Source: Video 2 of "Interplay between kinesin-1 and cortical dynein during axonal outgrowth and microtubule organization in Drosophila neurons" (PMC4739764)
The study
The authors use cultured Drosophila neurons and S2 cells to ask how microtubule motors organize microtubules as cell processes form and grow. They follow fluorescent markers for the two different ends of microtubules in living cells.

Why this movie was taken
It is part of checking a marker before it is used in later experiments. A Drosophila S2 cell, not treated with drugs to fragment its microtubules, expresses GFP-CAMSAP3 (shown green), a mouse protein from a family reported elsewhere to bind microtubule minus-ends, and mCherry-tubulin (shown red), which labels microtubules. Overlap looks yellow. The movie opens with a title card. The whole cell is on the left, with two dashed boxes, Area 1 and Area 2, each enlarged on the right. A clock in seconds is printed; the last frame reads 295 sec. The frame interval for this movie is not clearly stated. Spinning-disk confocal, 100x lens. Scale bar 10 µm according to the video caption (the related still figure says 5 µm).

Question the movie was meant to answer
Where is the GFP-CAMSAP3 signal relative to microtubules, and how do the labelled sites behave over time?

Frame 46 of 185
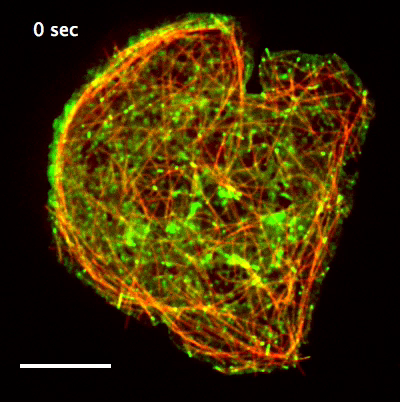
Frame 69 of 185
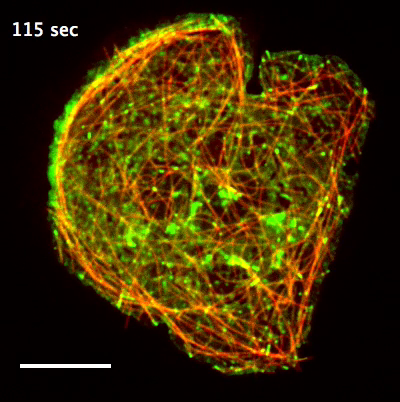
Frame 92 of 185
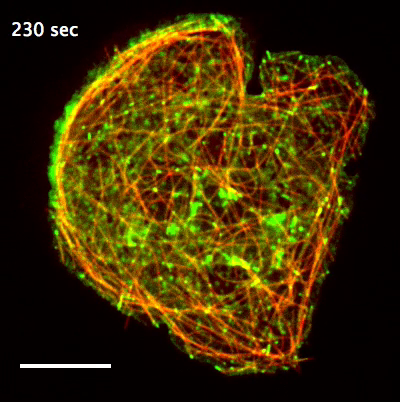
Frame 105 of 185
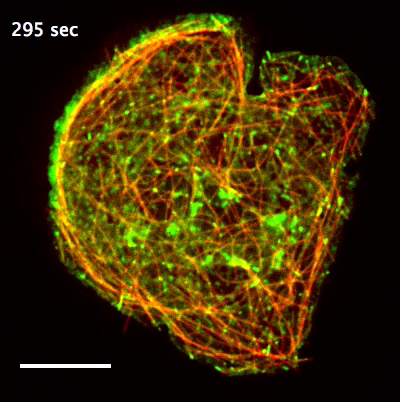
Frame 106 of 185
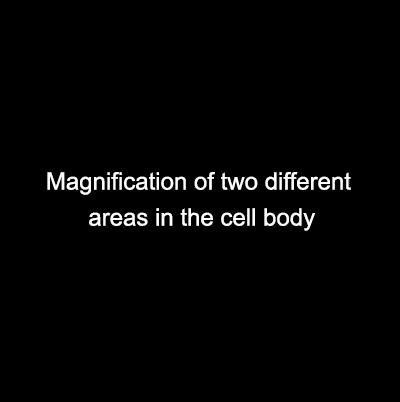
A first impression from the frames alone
Many CAMSAP3 sites lie at the cell edge, some at the outer tips of filaments, suggesting minus-end-out microtubules in a cell without processes. Seen: dots and short rods line the lobe edge and right margin, and several lie at outer ends of faint filaments. Some persist for 295 s. Established: interphase microtubules are often described with plus ends facing the cortex, while kinesin-1 sliding in Drosophila cells can push minus ends outward. Inference: mixed polarity may already exist at an ordinary cell margin, perhaps with minus ends captured there. Dots with no visible filament could be cortical CAMSAP3 instead.

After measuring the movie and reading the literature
Microtubule minus-end marker dots at one cell's edge
In one fly cell without long processes, a marker of microtubule minus ends forms long-lasting dots at the rim, a few of which look like caps on filaments; polarity was not measured there, and in the only comparable cell filmed (1 of 1) the marker is almost absent from the rim, where most tracked microtubules grow outward.

The first reader saw CAMSAP3 sites lining the margin of an S2 cell that has no long processes and proposed that minus ends point outward there. The decisive test, EB1 with CAMSAP3 in this cell, cannot be run, and the nearest substitute came out against a general claim.

The dots are real. They line the lobe, right and left margins from 0 to 295 s, with negligible drift and no bleaching. The 36 sharpest edge spots moved a median of 0.16 µm and 33 kept most of their contrast. Roughly 8 of 36 look, by eye and unblinded, like caps on filaments running inward.

The emphasis on the edge is weaker. Absolute spot density within 2 µm of the margin is 1.16-1.41 times the interior. A contrast-normalised count gives a larger excess in the outermost 0.5 µm, in the first reader's favour, but it is biased by the dark background outside the cell. Interior spots are at least as persistent (269/427 versus 65/136 at the edge; about 5% for random points). An automated search for dots with a single inward filament gave 14, 22 and 29 of 105 at three thresholds against 17, 19 and 23 at random points, which leaves the tip claim undecided. Compression corrupts red under saturated green dots. Part of the rim signal is a diffuse green band that may be cortical or over-expressed protein.

Video 3 is one attached S2 cell with EB1 and CAMSAP3 together. CAMSAP3 is nearly absent from its outer 2 µm (0.003 versus 0.167 spots per µm2). Of 24 comet tracks within 4 µm of the edge, 14 went outward, 2 inward and 8 along it. With one cell and a dimmer probe, this shows that a minus-end-rich margin is not general; it does not show that the Video 2 reading is false.

I infer that CAMSAP3 marks minus ends scattered through the network, some lying at the thin margin where single ends can be resolved. A few minus-end-out filaments are plausible. Sliding by kinesin-1 and capture by the cortex are both untested here.

Fig. 1B is this cell with the same edge boxes, and the text already reports that decorated ends lack dynamic instability. Minus ends at process tips are the paper's main result, and its model has kinesin-1 driving them toward the membrane before processes form. Cortical minus-end capture is known from the fly oocyte (PMC4943857). What remains is a small descriptive case: one cell, not repeated in the one comparable movie.

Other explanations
1. Cortical, membrane or lattice CAMSAP3 from over-expression, not ends (about 22%, at least for the left green rim and dots without filaments). For: diffuse green lamella, lattice decoration, large green patches; CAMSAP3 was chosen because it expresses more strongly than Patronin. Against: sharp rods that look like filament caps.
2. Specific capture of minus ends at the cortex, e.g. a Shot-like anchor (about 12%). For: edge dots barely move (median 0.16 µm); outermost-rim excess in the normalised measure; Patronin/Shot foci exist in the oocyte. Against: interior dots equally still; Video 3 edge nearly empty of CAMSAP3.
3. Colour misregistration or display effect (about 5%). Local red-green offsets are up to about 0.7 px (top; 0.35 px or less elsewhere), small against rods several px long. Compression does corrupt red at bright dots.
4. Edge dots are plus ends (about 1%). Source controls and lack of dynamics argue against.
Video 3 test: CAMSAP3 spots 0.003 per µm2 in the outer 2 µm versus 0.167 deeper. EB1 tracks averaging under 4 µm from the edge: 14 of 24 outward, 2 inward, 8 tangential (stricter threshold; 58 tracks in all versus 2 in time-shuffled data); looser threshold 23 of 36, 2, 11 (92 versus 18 shuffled, so noisier). Deeper than 4 µm: 16 outward, 9 inward of 34, so polarity is mixed inside. Limits: one cell, dimmer probe that bleaches, 19 frames at 3 s; an absolute spot threshold may miss dim edge dots.

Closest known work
PMC4739764 (source, opened): nearest. Minus-end-out microtubules push the membrane at nascent process tips, with a model that starts before processes form. Same cell type, marker and proposed polarity; edge dots in a process-free cell are shown (Fig. 1B) but not discussed.
PMC4943857 (opened): Shot recruits Patronin to cortical foci that capture and stabilise minus ends in the Drosophila oocyte. Same idea of cortical minus ends; different cell, fly protein, anchoring demonstrated.
Search abstracts only, not opened: PMC13739272 (Shot and dendritic microtubule orientation), PMC8335404 (Patronin polarised in histoblasts), PMC10184829 (paracingulin recruits CAMSAP3 to tight junctions).
Left as new: only the description of still CAMSAP3 dots at the margin of one process-free S2 cell.

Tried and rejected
First mask damaged by white-label exclusion and scale bar missed; redone in a check. The one-arm filament test did not clearly separate dots from matched random points and had no positive control, so no automated tip count is claimed. Edge-specific persistence was tested and rejected. Drift, bleaching and channel shift are too small to explain the dots. The 10 vs 5 µm scale-bar conflict is unresolved: distances would halve and densities rise fourfold; ratios would not change. Searches 23-26, 28-30 and 35 found no paper mapping CAMSAP3 at the margin of process-free S2 cells, but they cover only open PMC titles and abstracts; Goodwin and Vale 2010 (Patronin in S2 cells, cited inside PMC4943857) did not come up and was not read.

